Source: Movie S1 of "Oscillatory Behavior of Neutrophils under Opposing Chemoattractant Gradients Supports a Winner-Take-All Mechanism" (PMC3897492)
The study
The authors place primary human neutrophils, isolated from the blood of healthy volunteers, in a fibronectin-coated microfluidic channel 350 µm wide, expose them to chemoattractants (fMLP, IL-8, LTB4) as uniform concentrations, single gradients or opposing gradients, and track how individual cells migrate. They also build a mathematical model of neutrophil chemotaxis.

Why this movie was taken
It is the isotropic condition, for comparison with companion movies of a single gradient and of two opposing gradients. The same LTB4 concentration, 50 nM, is present everywhere, under slow continuous flow. Single panel, transmitted light (the methods say DIC, 10X objective), no fluorescent marker. The two long horizontal lines fit the channel walls. Coloured dots and lines are tracks of selected cells; the methods describe manual tracking, and the colours only tell cells apart. Images were taken every 10 s; if every image is kept, the 120 frames cover about 20 min, but no clock is printed. Scale bar 50 µm.

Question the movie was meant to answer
How do neutrophils move, in path, direction and distance, when the chemoattractant is uniform across the channel?

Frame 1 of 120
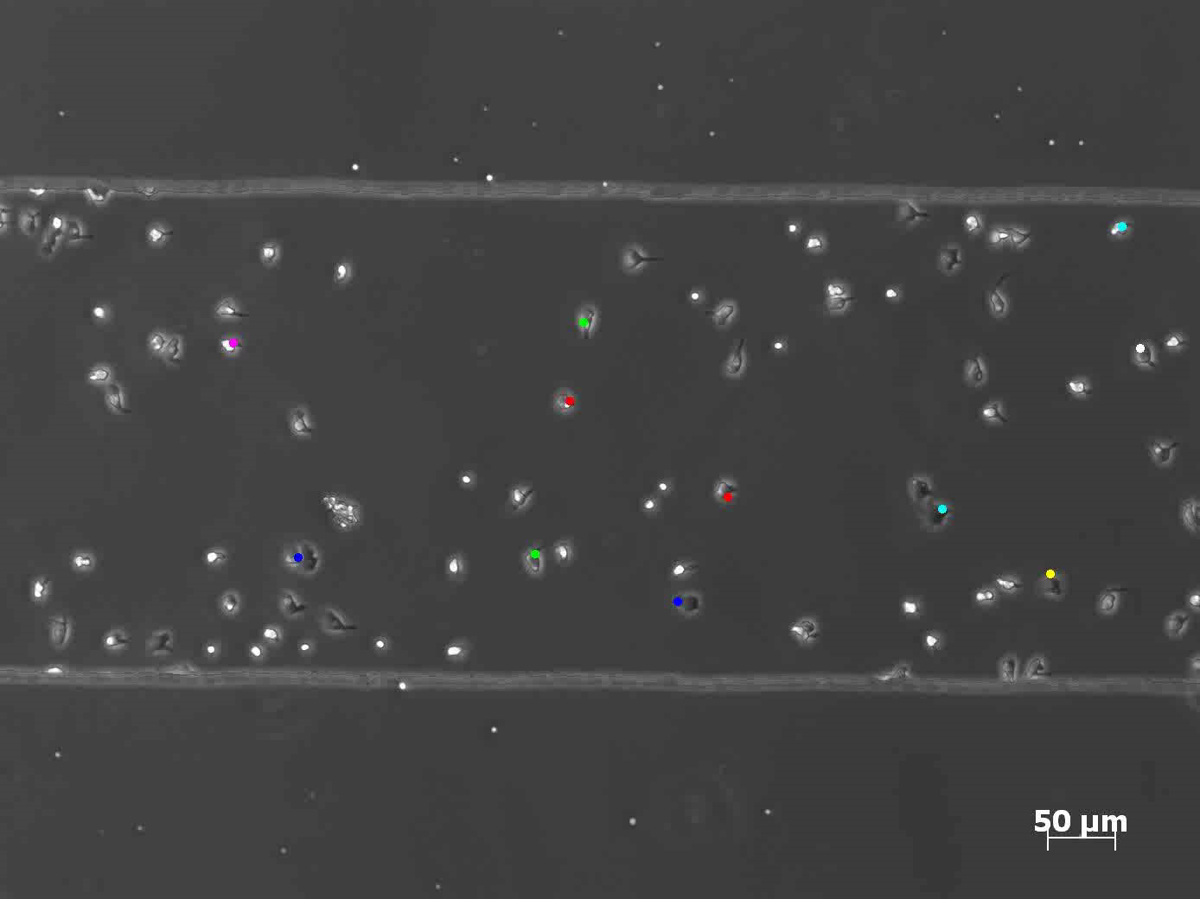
These are human neutrophils crawling on fibronectin, which their integrins grip, in a channel where LTB4 is the same everywhere. From other work, LTB4 acts through the Gi-coupled receptor BLT1: PI3K and Rac drive branched actin into a leading lamellipod, while RhoA and myosin II contract the rear, the uropod. In a gradient, uneven receptor occupancy biases where the front forms. Here occupancy should be nearly equal around each cell, so the test is whether cells still polarise and move (chemokinesis), and whether their paths share any direction. Slow flow is the one external asymmetry left, and could in principle bias them.

The population is already mixed. Many cells are spread, irregular or elongated, several with a thin dark process, and these processes point differently from cell to cell, suggesting that polarity is being set individually rather than by a common cue. A still image cannot say whether each process is a trailing tail or a protrusion. Other cells are compact and bright, probably rounder and less adherent, though the smallest could be other blood cells or debris. Cells lie across the whole width with no obvious pile-up at one wall. Tracked cells carry only starting dots, so motility remains to be shown.

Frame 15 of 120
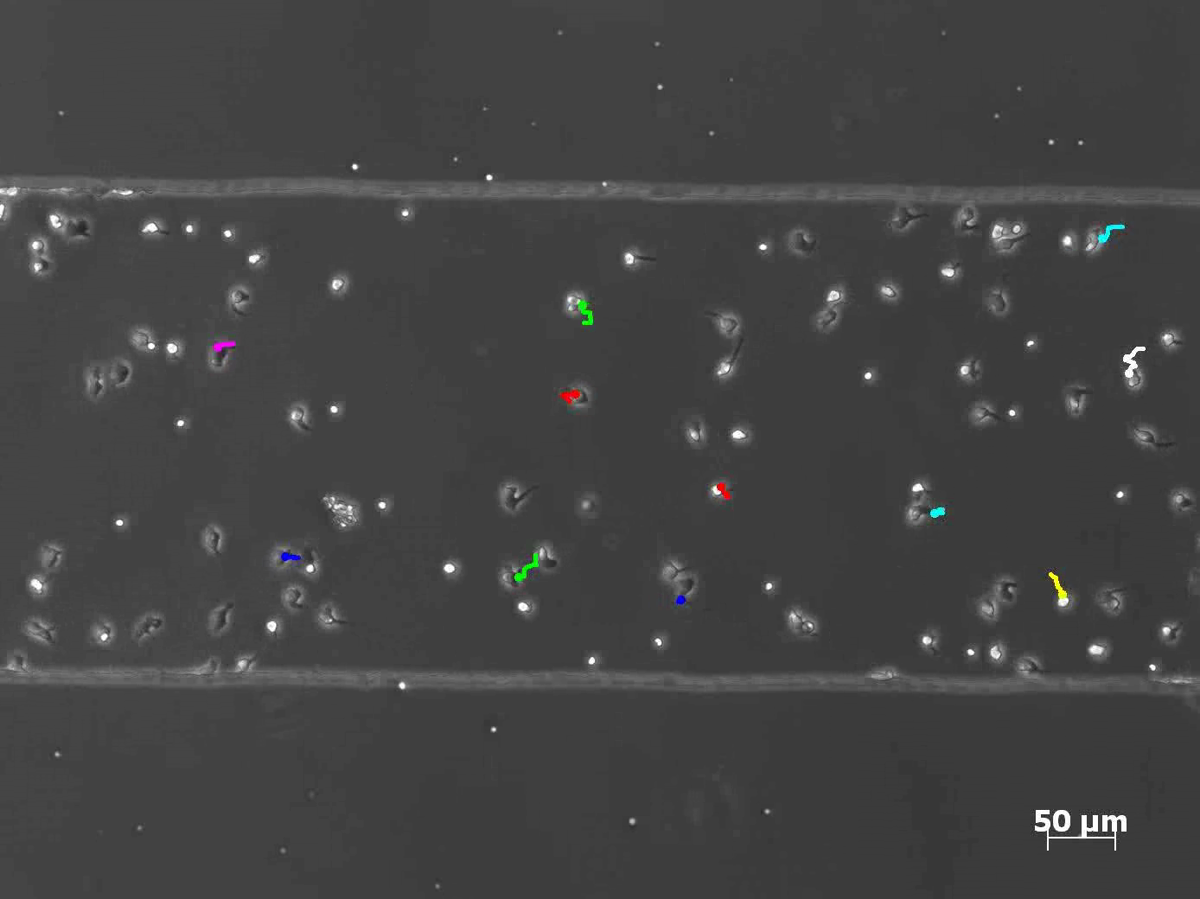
Uniform LTB4 is enough to set the neutrophils moving: this is chemokinesis, with individual and often bent paths. If every image was kept, about 2.3 min have passed, and the fastest tracked cells have shifted roughly 20 µm, near 8–9 µm/min. They head different ways and several bend sharply, while others, including one in the lower mid-channel, have barely moved. Probably each cell's Rac-driven front forms through internal feedback and is readily replaced.

The headings are not equally shared out, however. Among about 37 untracked cells followed over this interval, 18 shift more than 3 µm leftward along the channel and only four rightward, whereas equal numbers move toward the two walls. Debris outside the channel stays fixed, so this is cell movement, and a weak cue along the channel, such as flow, is already plausible.

One untracked mid-channel cell has moved its body away from a lengthening thin process, so there at least the process is a trailing tail, probably a rear still held by integrins.

Many compact bright bodies come and go between frames, fitting loose cells carried by flow. Of two that arrived mid-channel, one has already flattened, suggesting recruitment onto fibronectin continues.

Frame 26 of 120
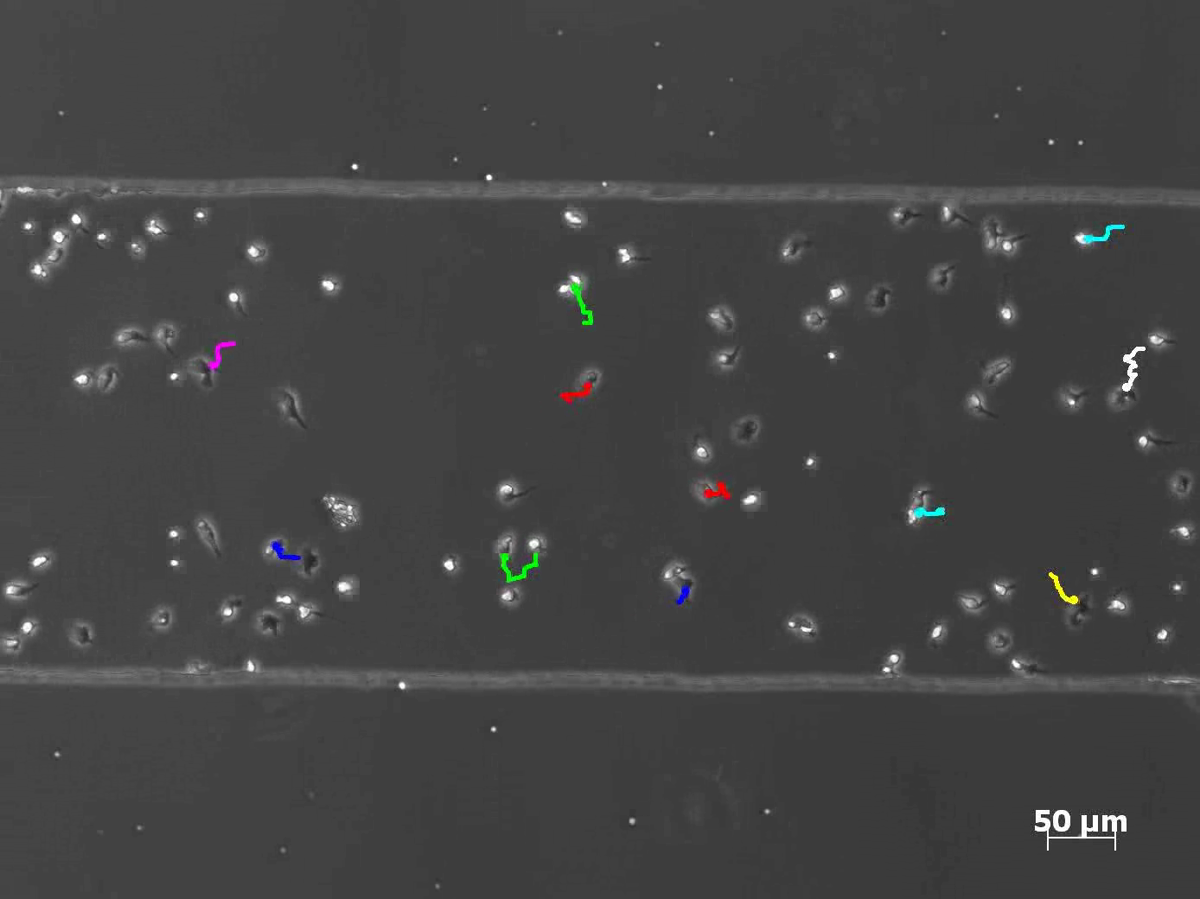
The neutrophils keep crawling but often do not hold their headings, which is what uniform LTB4 should produce if each front is self-generated and easily replaced. In about 1.8 min, if every image was kept, one lower mid-channel cell nearly reverses across the channel, making a V of roughly 40 µm that leaves it only about 25 µm from its start. Another swings from along the channel to across it, while two others hold a leftward course.

A leftward lean persists over these individual turns. Most tracked cells are displaced that way, and among untracked cells followed here 17 shift more than 3 µm left against five right, with no clear preference between the walls. A weak bias along the channel is therefore likely, though the image does not show its cause.

Compact and spread now look like interchangeable states in at least some adherent cells. Several bright bodies, including two tracked cells, flattened, whereas an untracked upper-left cell drew in and became compact and bright. Probably the balance between Rac-driven spreading and myosin contraction shifts within each cell. Another untracked cell stretched into a long tail with little net travel, so polarising does not guarantee fast progress.

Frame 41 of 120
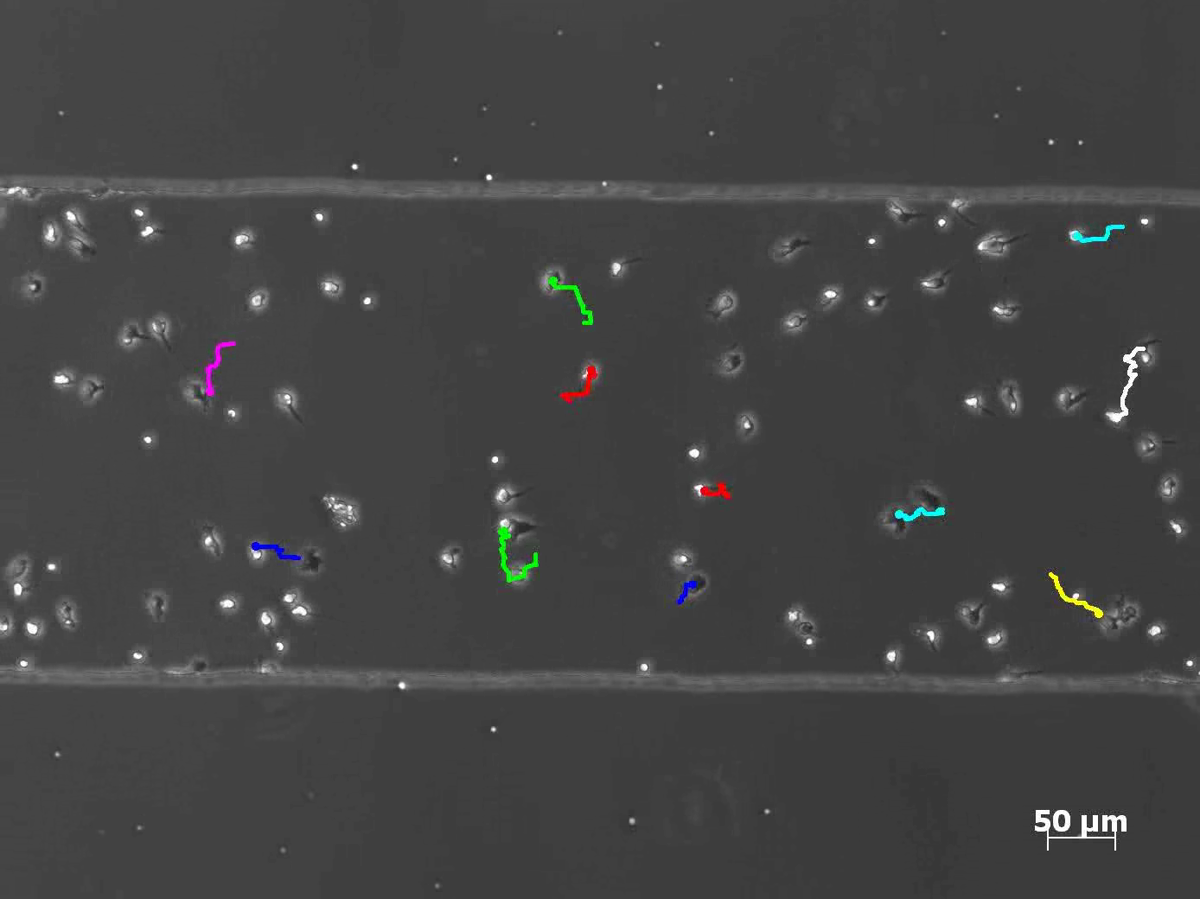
The neutrophils now show short-term persistence along individual courses, so each front probably lasts for minutes before being replaced. In about 2.5 min, if every image was kept, the quicker tracked cells cover roughly 15–23 µm (6–9 µm/min). Two continue toward the lower wall and two leftward, while another runs rightward and downward. The cell that had nearly reversed keeps climbing, and a neighbour swings from upward to leftward.

The steady rightward run and an untracked upper-left cell moving about 17 µm right while flattening show that no cue dictates heading. The population still leans left, though: 23 untracked cells shift more than 3 µm that way against eight rightward, while eight move toward each wall. A partial bias along the channel, which single cells can ignore, fits both observations.

Motility is also uneven under the same LTB4. One tracked mid-channel cell goes from spread to compact and nearly stalls. An untracked tailed cell draws in its body yet barely moves, probably because its rear stays attached.

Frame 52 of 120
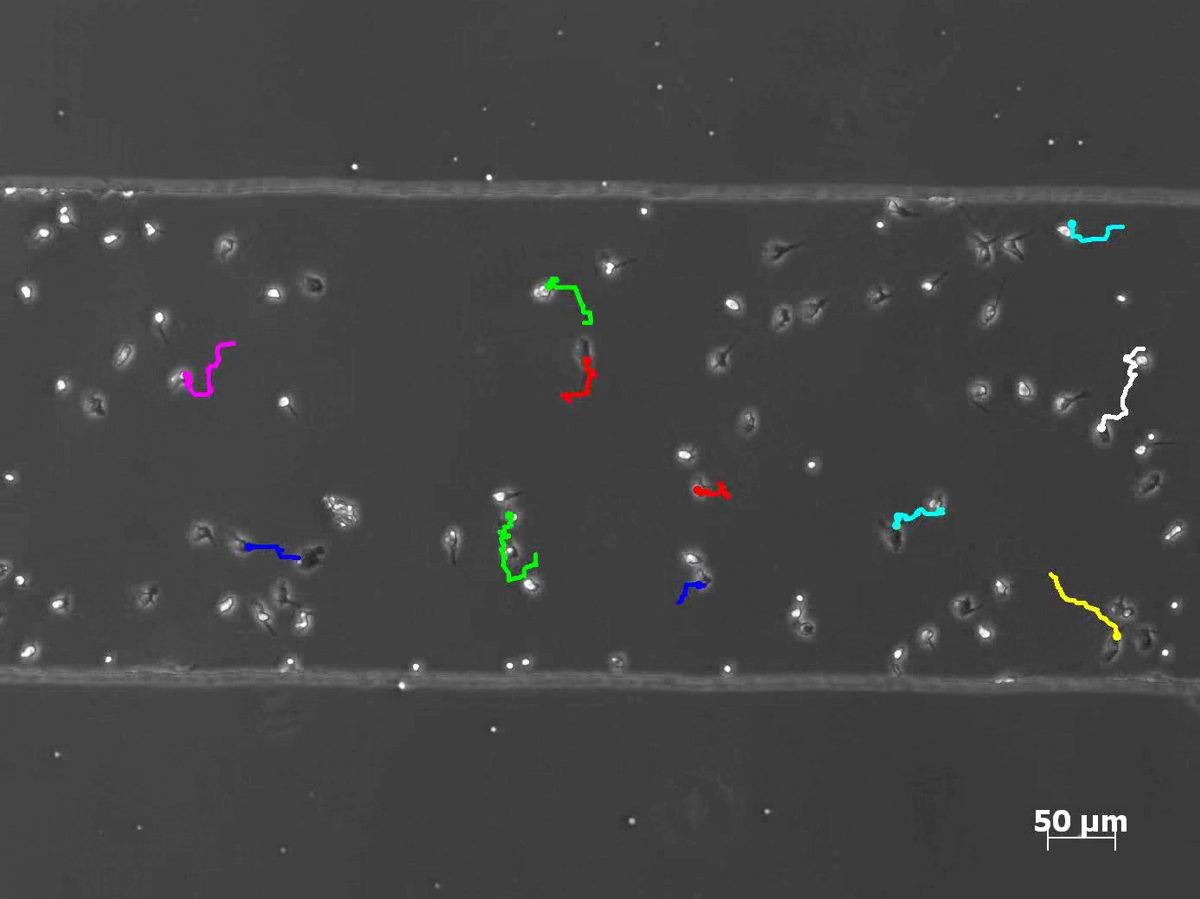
The neutrophils stay motile on individual, turning courses. Over about 1.8 min, if every image was kept, the tracked cell at left that was heading for the lower wall swings left and then back up in a smooth U, covering roughly 25 µm. That looks more like an existing front being steered than a new one forming at the rear, so my "replaced front" account probably doesn't fit every turn. The rightward and downward runner adds about 20 µm almost straight, so persistence varies widely between cells.

Both leftward runners lose their course: one nearly stalls and changes from compact to spread, while the other turns toward the lower wall. A lower mid-channel cell steps right. Even so, among untracked cells 18 shift more than 3 µm leftward against seven rightward, so the lean along the channel continues as an average that individuals break.

Two untracked upper-left neighbours approach each other, each moving about 10–13 µm; one flattens as the other becomes compact. Opposite headings and shape changes so close together point to cell-intrinsic control, probably of the Rac–myosin balance.

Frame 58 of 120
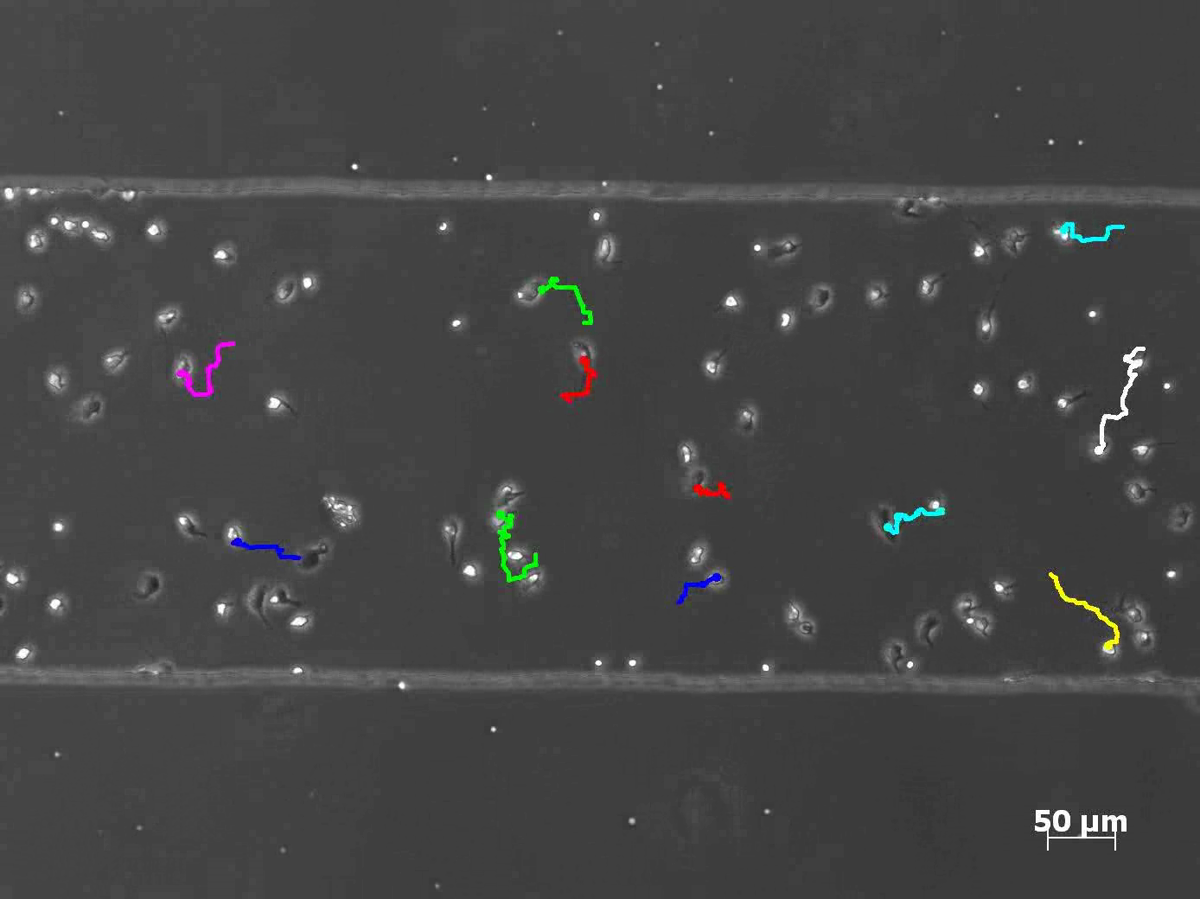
The neutrophils switch between running and pausing on their own schedules, as expected if LTB4 keeps their motility machinery active without steering it. In about 1 min, if every image was kept, a tracked cell near the right edge runs some 15 µm straight toward the lower wall, the quickest step here. The lower mid-channel cell adds about 12 µm rightward, while an upper one creeps left. The steady rightward and downward runner bends back leftward and becomes compact, and the U-turning cell nearly pauses, so even straight runs end without an obvious shared trigger.

Two untracked upper-left neighbours keep converging, from roughly 30 to 17 µm apart, and swap states: the compact one flattens while the spread one rounds up. Opposite changes so close together argue against focus drift and support reversible, cell-intrinsic switching, probably in Rac–myosin balance. Their approach could be chance; local signalling between them, such as secreted LTB4, cannot be tested here.

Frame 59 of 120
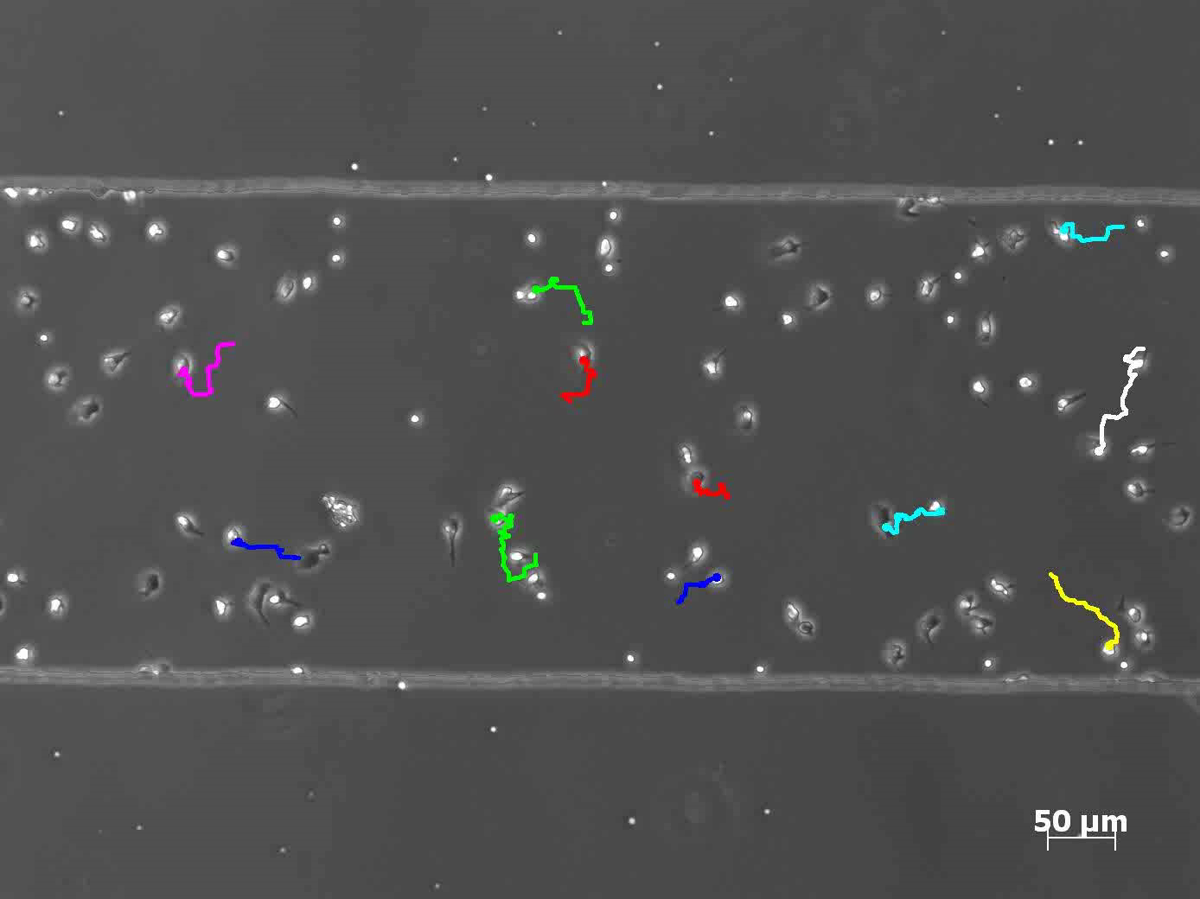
The attached neutrophils barely advance over this single step (about 10 s if every image was kept), as expected at the crawling speeds seen so far, roughly 1–1.5 µm per image. The climbing tracked cell sidesteps about 4 µm leftward and the upper mid-channel tracked cell creeps left, while most others pause. This is too short to judge heading.

What changes most is the loose population. Small bright bodies vanish and others appear tens of micrometres from the nearest earlier ones, far too fast for crawling, so flow is probably carrying them. They cannot be matched reliably enough to give its direction. Attached cells beside them stay put, so this flow is not visibly dragging them, though it could still bias their steering.

The upper mid-channel tracked cell, which was broad and flat, now shows two bright spots. The one at its left edge was already present one image earlier and has not moved, so it belongs to the cell and may mark the start of rounding up; the second could be a passing body. The whole image is also brighter here, so a gain in brightness alone proves nothing. The converging upper-left pair holds its spacing.

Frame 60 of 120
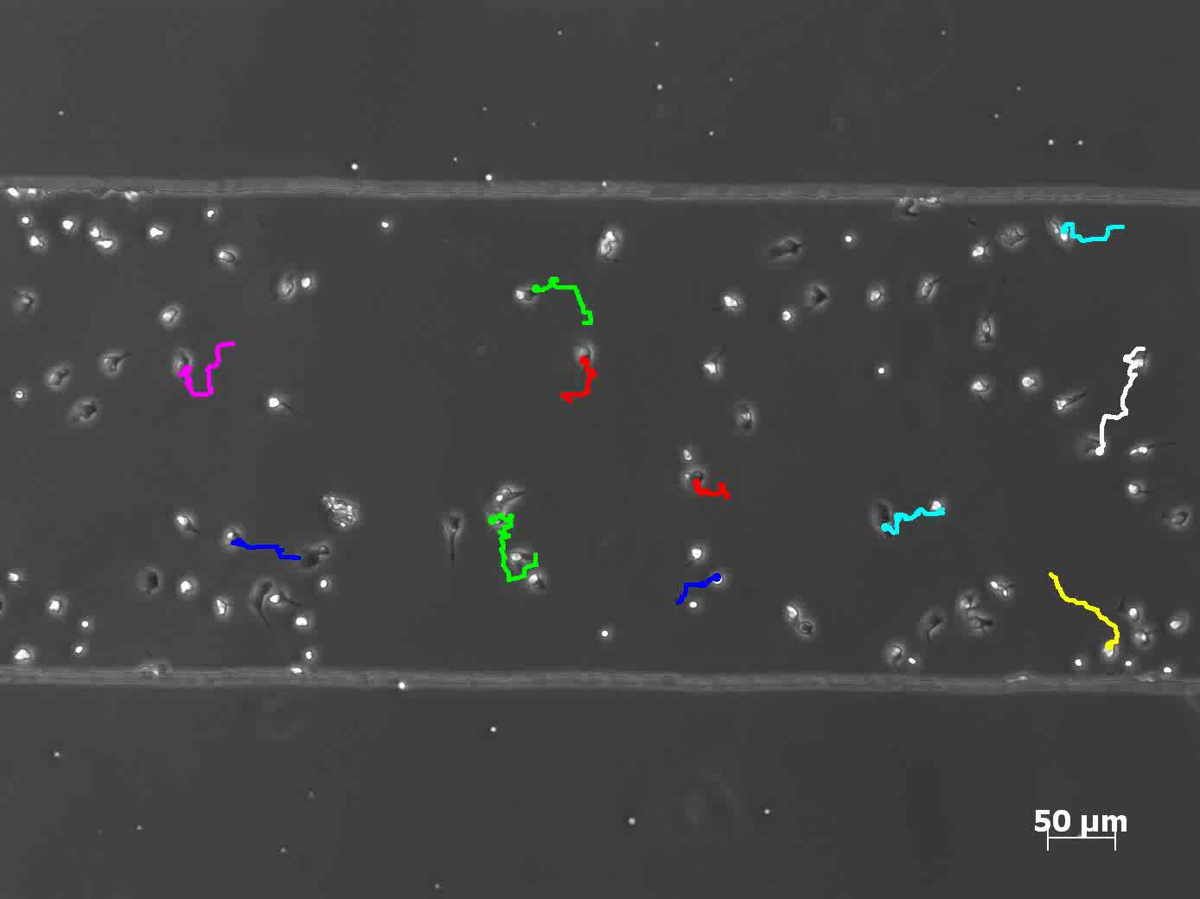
The attached neutrophils crawl too little to show new steering in this single step (about 10 s if every image was kept). The climbing tracked cell shifts perhaps 2 µm farther left, while most other tracks gain almost nothing and the tailed cells keep their shape and place. Uniform LTB4 therefore produces no sudden, shared turn or contraction here.

The upper mid-channel tracked cell keeps the bright spot at its left edge, while the second spot is gone and the flat area behind shrinks. The short-lived spot may have been a passing body, but the persistent one and the shrinking flat area fit the neutrophil itself rounding up, probably by drawing its rear toward its front. A small body beside an untracked upper mid-channel cell also vanishes as that cell looks larger and double-spotted, so contact or overlap is possible there.

Loose bodies turn over almost completely, again fitting carriage by flow, with no readable direction. The upper-left pair draws slightly closer, to about 16 µm, and keeps its compact and flattened forms, so its compact member is a resident cell, not a passing body.

